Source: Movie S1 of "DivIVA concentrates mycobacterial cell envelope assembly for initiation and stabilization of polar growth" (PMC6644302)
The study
The authors study the tropomyosin-like protein DivIVA (Wag31) in the rod-shaped bacterium Mycobacterium smegmatis, and ask what part it plays in cell shape and in where new cell envelope is assembled.

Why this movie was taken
To follow single cells, rather than a population, after DivIVA depletion is stopped. In this strain the only copy of DivIVA carries eGFP and a tag that makes it degrade when anhydrotetracycline (ATC) is added. Cells were kept in ATC for 16 h, which makes many of them spherical, then ATC was washed out and adherent cells were covered with 0.7% agarose LB. Filming starts 14 h after washout. Single panel: grey is transmitted light (DIC, 100X, every 8 min by the methods); green is DivIVA-eGFP (every 40 min by the methods). How the two channels are combined in the file is not stated. No clock or scale bar is visible in the first and last frames; total duration is not stated.

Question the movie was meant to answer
What, if anything, happens to the shape of a spherical cell after ATC removal, and when and where is DivIVA-eGFP seen relative to it?

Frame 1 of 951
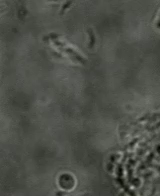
Mycobacterium smegmatis normally keeps its rod shape by adding new envelope (peptidoglycan, arabinogalactan and mycolic acid layers) near its poles rather than along its side walls. It lacks MreB, the actin homologue that guides side-wall growth in many other rods. DivIVA is known from other work to form coiled-coil assemblies on the inner face of the membrane at poles and septa, where it helps confine envelope synthesis. Here ATC had the only DivIVA copy degraded, so growth lost its polar focus and many cells rounded up. With ATC gone, newly made DivIVA-eGFP can accumulate again, and the test is whether a sphere, which has no inherited pole, can establish a growth site, and whether DivIVA marks it beforehand.

Fourteen hours after washout, an isolated cell below the centre of the field is still round, with a smooth outline and no bulge, so it has not visibly begun polar growth. Short rod-like cells lie elsewhere, one alone and several bundled, so the population is mixed; whether these recovered or never rounded cannot be told. A dense clump sits beside the sphere. No DivIVA-eGFP focus is distinguishable in any cell, which could mean too little protein, or simply no fluorescence exposure at this time point.

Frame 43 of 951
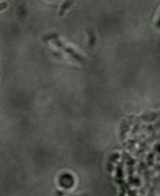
The sphere has still not broken symmetry: its outline stays round, with no bulge or tip. Its darker centre and broader halo arise together with contrast changes in the other cells, so they fit a focus shift better than a change in wall or volume. Without an inherited pole, the cell probably has to gather enough DivIVA at one patch of membrane before envelope synthesis becomes local, but no DivIVA-eGFP focus is visible on it yet. It could also be dormant or dead, which this interval cannot exclude.

A rod end becomes distinct at the upper left edge by refocusing rather than growth or drift: its blurred outline and a faint fluorescent mark already lay there, while the other cells hardly move. DivIVA-eGFP is weak but above background at this end, at the tip of the rod at the right edge, and low in the clump. DivIVA is therefore probably back at the poles of some rod-shaped cells while the sphere lacks a detectable focus. The clump's texture shifts without clear expansion.

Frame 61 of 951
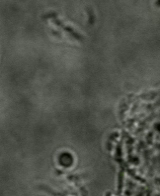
The sphere has still not established a growth site: its outline stays round, its diameter has not visibly changed and no DivIVA-eGFP focus is resolved on it. The small dark body just beneath it keeps the same offset and lies outside its halo, so it is probably neighbouring material rather than an outgrowth. The whole field has shifted together, bringing more cells into view without cell movement or growth and carrying the rod end at the upper left out of the field.

Rods at the base of the clump do carry DivIVA-eGFP. One weak focus sits near the upper end of an upright rod, and another lies by the far end of an oblique rod. The first persists and matches the faint signal noted earlier in the clump, strengthening that reading. The signal on the rod at the right edge also shifts with its cell, so it is probably real. These rods have probably accumulated DivIVA at poles or septa, though crowding hides which, while the sphere has yet to gather a detectable cluster.

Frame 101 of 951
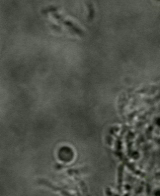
The sphere still has no growth site: its outline remains round and smooth, with no DivIVA-eGFP focus on it. Its dark interior has broadened slightly and paled at the centre, but the outer halo has hardly widened. That fits a small change of focus; slight swelling from unfocused envelope insertion or water uptake is possible but not shown. The dark body beneath it keeps its offset, further evidence that it is a neighbour rather than an outgrowth.

DivIVA-eGFP persists at both foci in the clump's rods, without spreading to detectable new sites. The foci lag while the cells drift, then jump together at the end and land back on the same rod ends. A new fluorescence exposure catching up with the drifted cells explains this; DivIVA has not relocated, and the placement of the foci at the upper end of the upright rod and the far end of the oblique rod is confirmed. The isolated rods show no measurable elongation, so recovery of growth is not yet visible here.

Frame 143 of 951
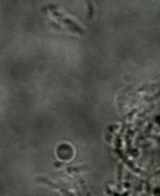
The sphere still has not broken symmetry. Its outline remains circular, without a bulge or DivIVA-eGFP focus, so nothing shows that envelope synthesis has become local. Its dark interior continues to broaden and pale gradually while the outer edge of the halo hardly moves. Slow, even expansion through dispersed envelope insertion would look similar, but contrast is also changing across the clump, so gradual defocus remains the simpler reading. Swelling alone would not supply the polarity needed to rebuild a rod.

Both DivIVA-eGFP foci persist in the clump without clear brightening or new sites. They stay almost fixed while the cells beneath drift together, which supports the earlier suspicion that one fluorescence exposure is held across several transmitted-light images. Their persistence here is therefore weak evidence for stable DivIVA assemblies. The isolated rods still show no measurable elongation, so growth is arrested or too slow to resolve over this interval.

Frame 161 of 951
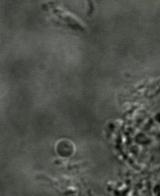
The sphere remains without a visible growth site: its outline is still circular and its outer diameter essentially unchanged, so there is no evidence that envelope synthesis has become local. One side of the cell darkened for part of this interval, but uneven illumination shaded the clump and background too and then cleared, so this was not the cell polarising. A small dark fleck now lies off-centre within the paler interior. It could be cytoplasmic material brought into focus, and with no eGFP signal there it cannot be read as a DivIVA cluster.

The clump's two DivIVA-eGFP foci are no longer clearly resolved; at most a trace remains near the lower one. Because the focal plane has also changed, exposing rounder bodies among the clump's rods, this does not show that DivIVA assemblies dispersed. Some of those bodies may be other rounded cells. The separate rods show no elongation distinguishable from drift and refocusing.

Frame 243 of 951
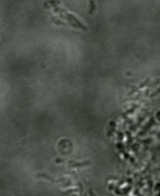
The sphere still has no growth site. Its outline remains circular, with no bulge and no DivIVA-eGFP focus. Its halo has gradually narrowed and dimmed, while the single dark fleck has given way to a granular interior. Shrinkage or loss of cell contents could look like this, but nearby rods sharpen over the same interval, so the focal plane has probably moved through a cell that is deeper than the rods. The apparent widening of its interior has now reversed, which weakens the swelling explanation I kept open earlier.

A straight rod just beneath the sphere becomes distinct where a blurred trace already lay. A gap separates it from the sphere, so it is a neighbour coming into focus, not an outgrowth. In the clump, some rounded outlines break up or fade, making my suggestion that they were rounded cells less secure. No DivIVA-eGFP focus is resolved there either, so these frames cannot show whether DivIVA is accumulating.

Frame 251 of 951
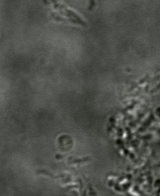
The sphere has not started polar growth. Its outline is still circular, with no bulge and no DivIVA-eGFP focus on its rim. Its granular interior now looks lopsided, darker along the side facing away from the clump and paler near the centre. Cytoplasm may have shifted within the cell, but a small change of focus through a deep, round body could look the same. Without a shape change or eGFP signal there, this asymmetry is not evidence of a new pole.

The sphere, the body beside it and the rod beneath it move together with the clump, so this is drift rather than growth or separation. The rods do not measurably lengthen. The change comes as one jump, so the interval probably holds only one new transmitted-light image, about 8 min by the methods. Even a healthy *M. smegmatis*, which in rich medium takes roughly three hours to double, would elongate only slightly in that time, so this stasis says little about whether growth has resumed.

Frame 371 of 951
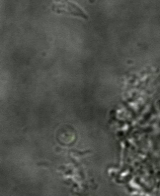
The sphere now appears to be breaking symmetry at the molecular level while its shape stays round. DivIVA-eGFP, undetectable on it before, first shows as a faint haze over the cell, then concentrates in a patch on the side facing the clump. The patch is centred only about halfway from the cell's centre to its outline, so it probably lies on membrane above or below the equator, or is still spread. The rim shows no bulge, but an outgrowth pointing along the viewing axis could be hidden.

Renewed synthesis has probably let DivIVA self-associate into a membrane cluster. A sphere's uniform curvature offers no obvious preferred site, so chance and cooperative assembly may choose one. Focus also jumped before the signal became clear, making the sphere look wider, so the patch may have existed earlier. From haze to patch the summed signal hardly changes while its peak rises, as expected if dispersed DivIVA is gathering, though sharper focus would look similar. Signal here at all makes my suggestion that the cell was dormant or dead less likely. Whether envelope synthesis follows is not yet visible.

The straight strand at the clump's edge appears with the focus jump and then keeps its length, so it is not evidence of growth.

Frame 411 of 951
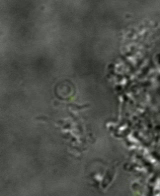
The sphere is probably consolidating its DivIVA into a tighter assembly, while its wall still shows no sign of local growth. The broad eGFP patch changes little at first, then becomes a brighter, more compact focus on the same side, facing the clump. Its peak roughly doubles but its summed signal rises only slightly, so DivIVA gathering into one cluster, or better focus, explains the step better than much new recruitment. The focus lies about 0.6 of the way from the cell's centre to its outline, so it is probably on membrane above or below the equator.

The focus then appears to slip to the outer edge, but only because the cell drifts beneath a fluorescence image that stays put; DivIVA has not left the cell or moved along its membrane. The outline remains circular, with no bulge and no clear change in diameter, so DivIVA clustering precedes any visible shape change here.

A second eGFP focus enters view over a small rounded body at the clump's edge. DivIVA is therefore detectable in at least one other cell, but its earlier history was out of view.

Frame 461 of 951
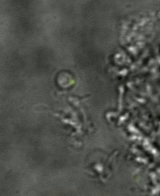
The sphere is keeping its DivIVA in one small cluster, so its new molecular polarity persists while its shape stays round. The eGFP focus lags behind the drifting cell at first, then returns to the side facing the clump, just inside the rim. The second cell's focus jumps in the same direction by a similar amount, so a refreshed fluorescence image explains this better than DivIVA travelling along the membrane, which supports my earlier reading of the slip. A small outward gain remains: the cluster now lies about 0.8 of a radius from the cell's centre, against 0.6 before. It may have slid, the cell may have rolled slightly, or an outgrowth tilted toward or away from the viewer may be starting.

The sphere's focus ends brighter and more compact, while the other cell's weakens. Continued recruitment, with DivIVA binding DivIVA already in the cluster, could do this, but a focus change affecting the two cells differently could too. The sphere's brief brightening and narrower outline accompany a focus jump across the field, so they do not show shrinkage or lost contents. No outgrowth is resolved, so DivIVA still precedes any visible local wall growth.

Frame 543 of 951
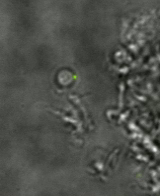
The sphere is still probably building up its DivIVA cluster, with no outgrowth yet resolved. The eGFP focus stays moderate at first, then brightens and tightens in a single step and holds through the rest of the interval, so the gain probably comes from one new fluorescence exposure. The second cell's focus stays faint in that exposure, which argues against a general rise in detected signal and favours local recruitment to the sphere's cluster, although the two cells may lie at different depths.

The focus also steps outward and along the rim. The second cell's focus steps the same way, matching the drift of the clump, so catching up with drift explains most of the movement along the rim. About 0.2 of a sphere radius outward is left over, and the cluster now lies on the outline itself instead of inside it. Sliding of the cluster, slight rolling of the cell or the start of a bulge could do this. The rim is hard to read beneath the bright signal, but the rest of the outline stays circular and no bulge projects beyond it. DivIVA therefore still marks one site, now more strongly, before any resolved outgrowth. The rods show no clear elongation.

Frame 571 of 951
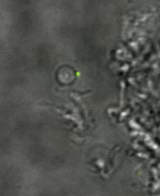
The sphere may now be starting to push out envelope at the site DivIVA marked. Early in this interval its eGFP focus steps outward and then holds, ending just beyond the circular outline, at about 1.3 radii from the cell's centre. The second cell's focus moves only with the drifting clump, and so does the sphere, so misregistration does not account for the step. It continues the smaller outward gains of the previous two exposures, so growth may have begun earlier than it can be resolved.

A membrane-bound cluster could lie there if a small bulge were carrying it outward, as expected when DivIVA focuses new wall synthesis. By the end, a faint dark shoulder joins the rim beside the focus, which fits a nascent tip, but focus has changed too and no clear outgrowth is resolved. Elsewhere the sphere stays round. The second cell's DivIVA stays weak; its brief prominence comes with passing shade over the field.

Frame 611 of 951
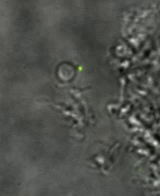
The sphere has now very probably begun polar growth, with DivIVA riding at the tip of a short new outgrowth. For most of the interval the eGFP focus holds just outside the rim, then steps clearly farther out, diagonally away from the rod bundle beneath. The sphere and the second cell's focus shift together in that step, but neither moves outward, so drift or misregistration cannot explain the extra displacement. A short dark extension now runs from the rim toward the focus, strengthening my tentative reading of the shoulder as a nascent tip.

DivIVA probably keeps envelope synthesis confined near this patch, so new wall pushes the cluster outward while it stays on the membrane. The single step most likely reflects a new fluorescence exposure rather than sudden growth. The rest of the sphere stays round with no clear change in diameter, arguing for local rather than dispersed insertion. The focus stays compact and bright, while the second cell's remains faint; the rods show no clear elongation.

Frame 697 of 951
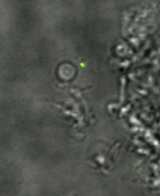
The sphere is probably still extending its new pole, with DivIVA carried at the advancing tip. The eGFP focus holds at first, then steps about 0.2 of a sphere diameter farther from the rim and holds again. The sphere and the second cell's focus barely move in that step, so drift or misregistration does not explain it. As before, one new fluorescence exposure probably captures growth that accumulated since the last.

The step has nearly the same oblique heading as the previous one, away from the rod bundle, so the tip has not turned. More of it runs outward than sideways around the sphere, but the sideways part is real: the tip swings by several degrees about the cell's centre. Growth at an angle to the old wall, pivoting of the protrusion or slight rotation of the cell could do this.

The dark extension is clear when the focus steps and less distinct later, when a small dark body shows just beyond the focus. This may be the tube's end, drifting ahead of a held fluorescence image. Its length and width cannot be read directly; a thin tube outside the focal plane would fit. The sphere's outline stays round with no clear change in diameter, and its DivIVA remains in one compact, bright cluster, consistent with synthesis confined to the new tip. The second cell's DivIVA stays faint, and the rods show no clear elongation.

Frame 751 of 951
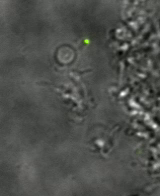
The sphere is building a polar extension, with DivIVA still at its advancing tip. The eGFP focus moves out in two similar steps, early and at the end, while the sphere and the second cell's focus move only together, with drift. The steps add about 0.4 of a sphere diameter in all, probably across two fluorescence exposures, which suggests fairly steady elongation rather than bursts.

Faint edges now run between the rim and the focus, strengthening the case for a thin, out-of-focus tube over a detached cluster. New envelope is probably inserted just behind the DivIVA patch. The sphere's diameter hardly changes, so its old wall is not being visibly remodelled: a rod-like pole grows from it instead.

Both steps run diagonally away from the rod bundle, on the same heading as the last two, so the tip is advancing along a straight path. The focus ends brighter while the second cell's stays faint, consistent with further recruitment at the tip, or better focus there.

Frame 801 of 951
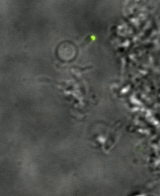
The sphere continues to lengthen its new pole, with DivIVA still at the tip. For most of the interval the eGFP focus holds, then advances by about 0.2 of a sphere diameter beyond the drift shared by the sphere, the clump and the second cell's focus. That is about the size of each of the last two steps, so elongation looks steady if each step is one fluorescence exposure. The heading does change: this step runs almost straight toward the clump instead of obliquely, so the tube may be pivoting or settling into the focal plane as it lengthens.

The extension itself is now better resolved: two nearly parallel edges run from the rim to the focus, enclosing a tube much narrower than the sphere. This makes a detached cluster unlikely. Its even width suggests that DivIVA keeps envelope insertion close to the tip, so older wall is left behind without continuing to widen. In other mycobacterial work, new material is likewise added just behind the pole.

The sphere keeps its round outline and close to its earlier diameter, so it is not visibly being consumed to form the tube. No second DivIVA focus appears on it.

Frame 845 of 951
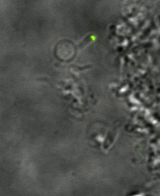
The sphere now shows its new pole as a continuous rod-like tube, with DivIVA-eGFP still in one compact cluster at the far end. At the end of the interval, the tube's two sides sharpen as the sphere's own rim loses contrast. The focal plane has therefore probably moved closer to the tube, and the change does not show sudden growth. The sides run nearly parallel from the rim, so the sphere and tube probably share one envelope and cytoplasm. This supports insertion near the tip, with older tube wall holding its width.

Further elongation cannot be measured here. The sphere, rods and clump drift slightly together while both eGFP foci stay fixed, as expected if one fluorescence exposure is being held. That drift could also explain why the cluster now sits toward one side of the tip, so DivIVA need not have moved along the membrane. The sphere keeps its diameter and has no second DivIVA focus, so it remains polarised at a single site.

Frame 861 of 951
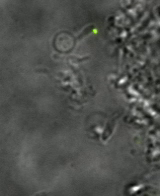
The sphere is probably still lengthening its new pole, with DivIVA leading the growth. Early in the interval the eGFP focus moves about 0.2 of a sphere diameter farther from the cell, while the second cell's focus moves almost entirely with the drifting clump, so registration does not explain the gain. This matches the earlier steps, so elongation has not slowed, and it again runs mostly toward the clump.

The focus then stays put while the cells drift beneath it, leaving it again on one side of the tube's rounded end. This supports my reading that the offset is not DivIVA sliding along the membrane. The tube now reaches about one sphere diameter beyond the rim and stays much narrower than the sphere, consistent with tip-confined insertion. Its darker interior and the dark specks in the sphere come with sharpening across the field, so they do not show cytoplasm being reorganised. The sphere keeps its diameter and single DivIVA cluster.

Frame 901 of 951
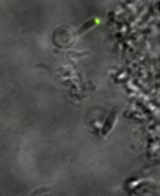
The sphere is still lengthening its new pole, and DivIVA remains at the growing tip. The eGFP focus holds while the tube's sides sharpen, then moves in one step at the end, leaving it nearly 0.2 of a sphere diameter farther from the cell's centre. The second cell's faint focus shifts with the drifting clump but not outward along the tube, so registration does not explain the gain. The step is close to earlier ones, so elongation continues at a similar pace.

The cluster now sits almost squarely on the tube's end, supporting drift under a held fluorescence image as the cause of its earlier sideways offset. The tube reaches about 1.2 sphere diameters beyond the rim and stays roughly a third of the sphere's width, as expected if insertion remains close to the tip and older wall keeps its calibre. The sphere's fading rim and altered interior come with refocusing; its diameter changes little, and no second DivIVA focus appears.

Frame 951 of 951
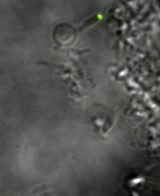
The sphere is probably still extending its new pole, with DivIVA capping it to the end of the movie. The eGFP focus holds for nearly the whole interval, then moves in the last step about 0.1 of a sphere diameter farther out than the drift shared by the sphere, the clump and the second cell's faint signal. This is roughly half the usual gain, and the shortfall is larger than the disagreement among those drift references. Elongation may be slowing, but the tube could also be tilting out of the focal plane, and one step cannot decide. The tube ends about 1.3 sphere diameters beyond the rim. The sphere's sharper rim and the tube's softer sides come with refocusing, as does the paling of the rod lower in the field.

Over the movie, this cell gathered a detectable DivIVA cluster before any outgrowth was resolved, then grew a rod-like extension from that site while its old wall stayed round. DivIVA thus probably marks and organises a new pole without an inherited one, though envelope synthesis was not labelled, and one cell cannot establish cause.

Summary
*M. smegmatis* grows by inserting envelope near its poles, and DivIVA is known to help confine that synthesis. Degrading DivIVA had left this cell spherical, without an evident pole. The file shows no clock. Transmitted-light images change every 10 frames and fluorescence every 50; if these are the 8- and 40-min intervals, filming lasted about 12.7 h.

Through frame 251 (about 3.3 h), the sphere stayed round without clearly detectable DivIVA. DivIVA-eGFP was a haze by the frame 301 exposure (4 h), a patch by 351 and a compact focus by 401 (about 5.3 h), while the outline stayed round. The focus lay about 0.6 of a radius from the cell's centre, on the side facing the clump, and reached the outline by frame 501. An outgrowth was suspected at frame 571 and very probable by frame 611 (about 8 h).

The focus then advanced in steps of roughly 0.1–0.2 sphere diameters per exposure, fairly evenly until a smaller last step. By frame 951 it capped a straight tube reaching about 1.3 diameters beyond the rim. The sphere kept its outline, so a new pole was added to the old wall rather than the whole cell being remodelled.

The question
The movie answers this clearly for one cell and partly in general. After ATC removal, the spherical cell grew a rod-like extension while its body stayed round; the sphere itself did not become a rod. DivIVA-eGFP was not clearly detected there in frames 1–251, appeared as haze in 301, gathered to one side by 351 and was compact from 401, before any outgrowth was resolved. It then stayed at the advancing tip (611–951), with the tube clearest from 801. Some rods carried weak DivIVA-eGFP foci within the first hour, before the sphere did.

DivIVA clustering preceded visible outgrowth by about 2–3 h, and its first appearance by about 3–4 h. The true lead may be shorter: the focus was already shifting outward across the sphere's outline from 401 to 551, so an outgrowth tilted toward or away from the viewer could have been hidden. Focus changes and sparse exposures blur the exact times, and earlier faint DivIVA could have been missed. One cell without labelled envelope synthesis does not prove that DivIVA caused the growth.

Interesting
1. DivIVA clustered and brightened for hours before outgrowth, while a second cell's focus stayed faint and no outgrowth was resolved there. A threshold amount of DivIVA may be needed to recruit the elongation machinery. In ordinary rods, the new pole grows slowly for about 3 h and Wag31-GFP reaches about 70% of its final level before fast growth begins (PMC6978421); here the focus peak was at very roughly two-thirds of its late brightness when it first passed the outline. Confidence is low to moderate, because depth and display scaling affect brightness. Test: titrate ATC and image calibrated DivIVA-eGFP in z-stacks with fluorescent D-amino acids, comparing cluster size with growth onset.

2. The tube held roughly one-third of the sphere's width although it grew from a broad, curved wall. Rod calibre may be set at the growing tip rather than inherited. Confidence is moderate for the even width and low for the mechanism. Test: measure tube width against sphere size and DivIVA cluster size across many cells, including DivIVA assembly mutants.

3. The final tube points roughly 30° around the sphere from the first compact focus, and the tip advanced obliquely until about frame 751, then more directly toward the clump. The cluster may have moved before growth fixed its site, or the cell may have rotated or the tube pivoted. Confidence is low: the channels register well at each new fluorescence exposure, but a flat image hides tilt. Test: z-stacks with both channels at every time point, with pulse-labelled wall as a fixed landmark.

